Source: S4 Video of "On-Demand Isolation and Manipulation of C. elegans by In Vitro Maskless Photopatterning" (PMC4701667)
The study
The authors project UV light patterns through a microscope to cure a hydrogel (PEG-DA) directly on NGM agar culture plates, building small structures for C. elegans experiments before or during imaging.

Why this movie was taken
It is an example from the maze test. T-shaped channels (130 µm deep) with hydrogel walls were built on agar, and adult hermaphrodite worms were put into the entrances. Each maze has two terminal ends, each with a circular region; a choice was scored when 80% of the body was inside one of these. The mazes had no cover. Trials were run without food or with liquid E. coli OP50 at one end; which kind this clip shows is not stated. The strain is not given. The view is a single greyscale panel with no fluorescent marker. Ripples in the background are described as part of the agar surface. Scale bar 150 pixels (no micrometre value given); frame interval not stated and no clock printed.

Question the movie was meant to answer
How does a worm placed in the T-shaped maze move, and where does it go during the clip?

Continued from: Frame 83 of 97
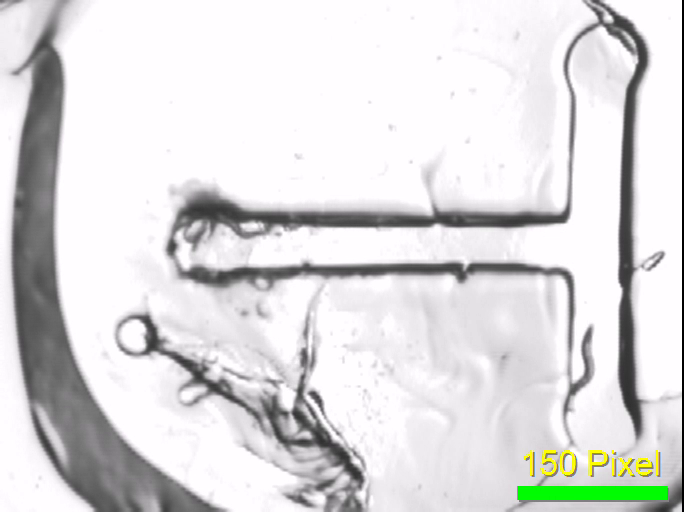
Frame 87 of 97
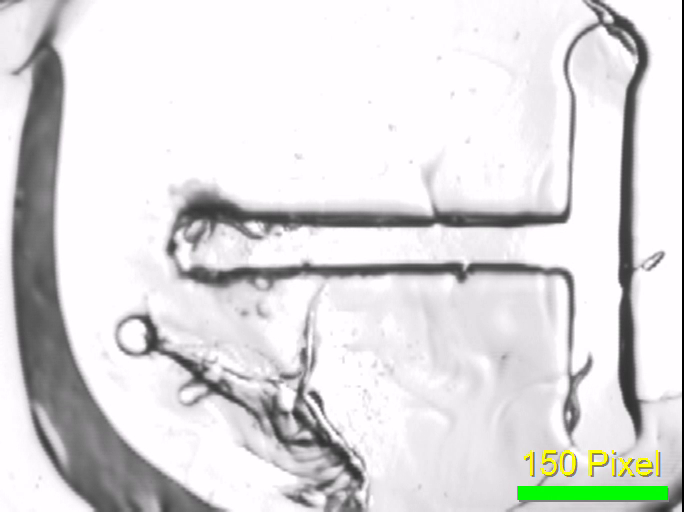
The worm brings about two-thirds of its body into the circular end with another open-space bend, so the slowing seen last time was brief and the wall did not stop it. Its front first leaves the wall and slants into the circle. It then curls back quickly and comes to lie against the wall further in, leaving a narrow gap beneath the new arch. The turn back starts away from the wall, so a dorsoventral switch in muscle contraction at the front probably drives it.

The wall contact behind this arch stays nearly fixed as the body feeds past it. The rear is drawn into the older crest in the arm, and its pointed tip now trails there, which fits a hermaphrodite's tail and forward crawling with little slip.

Roughly a third of the body still lies in the arm, so the 80% needed to score a choice is not reached. Continued advance argues against a lasting stop at food, but does not show whether food is present. The neighbour opens its loop slightly and stretches its tip stemward.

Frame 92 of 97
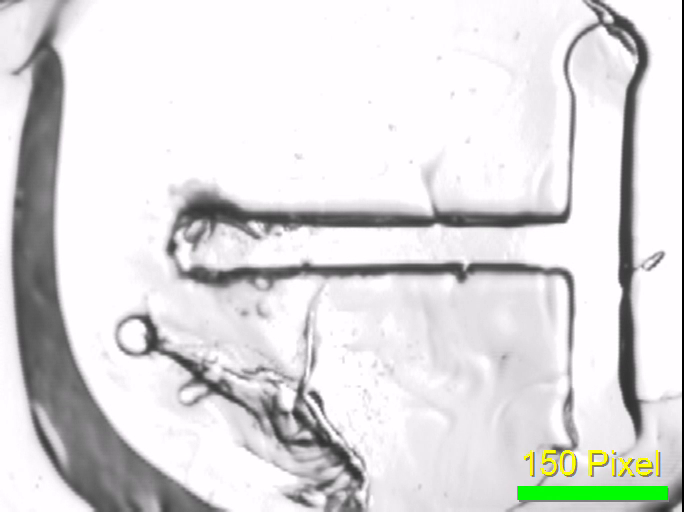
The worm turns its head out around the end of the circular end's wall while its rear is still being drawn in from the arm. The arch flattens first, closing the gap beneath it. By mid-interval a thin pale tip appears beyond the wall's end, over the hydrogel side, with the tail still out in the arm. Dark body then follows the pale tip out through the same turn, the step between them matching the pharynx-to-intestine boundary seen all along, so this is the worm's front and not liquid at the wall. Meanwhile the pointed tail swings onto the wall and is drawn steadily forward. The rear therefore still follows the front, and forward muscle waves probably continue, but the arch collapses sideways, so the low-slip reading does not hold here. Relaxation of that bend, or wall contact resisting it, could explain the flattening.

The tail enters the circle only when over a third of the body already lies past the wall's end. At most about two-thirds seems to be inside at any moment, so the 80% criterion is apparently not met and no choice can be scored. The worm could be climbing the edge of this uncovered maze or using a gap. The neighbour opens its loop further while keeping its base.

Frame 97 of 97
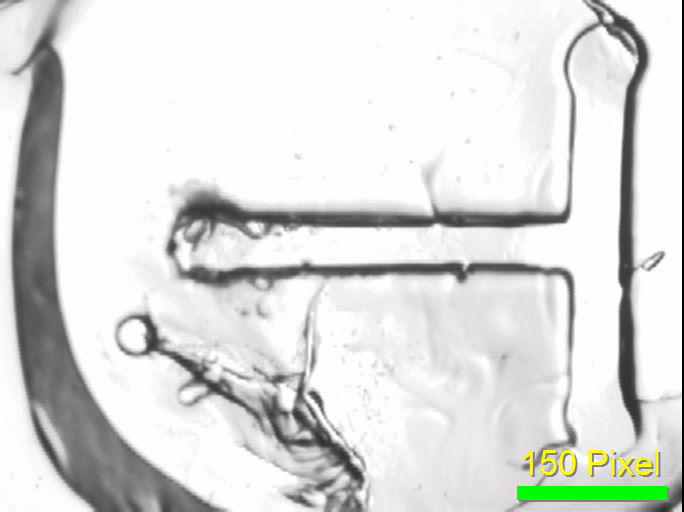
The worm feeds most of its body around the end of the wall and over the hydrogel side, apparently leaving the maze instead of settling in the circular end. Its front bends again once outside, and the body behind follows through the same two turns, so the rear still tracks the head's path with little slip. The pale tip and the step to darker body reappear beyond the scale label, confirming that the head leads. Forward muscle waves probably continue, with the wall edge and surface film supplying grip. The uncovered maze would let the animal climb over; a gap in the wall is also possible.

Progress is quick at first, then slows sharply, and in the last step the rear hardly moves. Roughly the last quarter of the worm still lies against the wall inside the circular end, so the exit is under way but not complete. The late slowing could be a pause, head sampling outside, or resistance at the wall's end. No choice can be scored, because the head left before the rear arrived. Continued travel out of the circle argues against a lasting stop at food, though whether food was there remains unknown. The neighbour recurls its tip at the entrance and never enters either arm.

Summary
An adult *C. elegans* crawls by alternating dorsal and ventral muscle contraction at its front, then passing each bend backward while the agar film resists sideways slip. In frames 1–18, bodies in the entrance chamber bent and reoriented without travelling. From about frame 20 one worm slid along a wall toward the stem, and by frame 39 a bend could be followed along its body; its neighbour proved to be a separate animal. The leader crawled down the stem in frames 39–67, alternating full-width bends with wall-following. Its rear mostly retraced its front's path, with some slip around frames 50, 74 and 88. It reached the junction and began turning by frame 71, had its whole body out of the stem by frame 76, and had its front in a circular end by frame 87. Its head rounded the wall's end from about frame 89, before its tail had left the arm. By frame 97 roughly three-quarters of it lay outside and it had slowed. The pale front with an abrupt step to darker body, opposite a dark pointed tail, shows forward crawling throughout; no sustained reversal was seen.

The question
The movie answers most of the question. How the worm moves is clear: it undulates forward, using open agar and walls, from the entrance chamber (from about frame 20) down the stem (39–67). Its route is also clear: the arm on its right-hand side as it travels (71–79), that arm's circular end (83–92), then out around the end of the wall (89–97). At most about two-thirds of its body seems to have been inside the circle at once, so the 80% criterion was apparently never met, although the boundary is partly hidden by the scale label. One run with unstated food placement cannot show preference or attraction. The neighbour stayed at the entrance.

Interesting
First, the worm left the circular end head first without pausing there for long. It may have climbed the uncovered wall or used a gap; I am fairly sure that it was leaving, but not how. Side-view imaging, and covered versus open mazes with and without food, would test this and show whether escapes bias scoring.

Second, the worm followed a wall to near the junction (frame 63), then left it, crossed the stem (67) and turned into the arm on the abandoned side (71). Internal bending rhythm or sensory steering may override wall guidance. The sequence is clear, the cause is not. Repeated runs with wild-type, touch-defective and chemosensory mutants in food-free mazes could separate these.

Third, the leader was not alone. Its neighbour kept bending but stayed at its wall; it could be stuck, injured or in a different behavioural state, and its dark, tapered visible end may be a tail, with the head hidden at the wall. A slender stray worm moved in the torn agar outside the maze, and a thread about a quarter of the leader's length, probably a young larva, crossed the stem behind it (frames 77–79). Other animals could leave touch or chemical cues, so testing each worm alone, then swapping starting positions, would help.

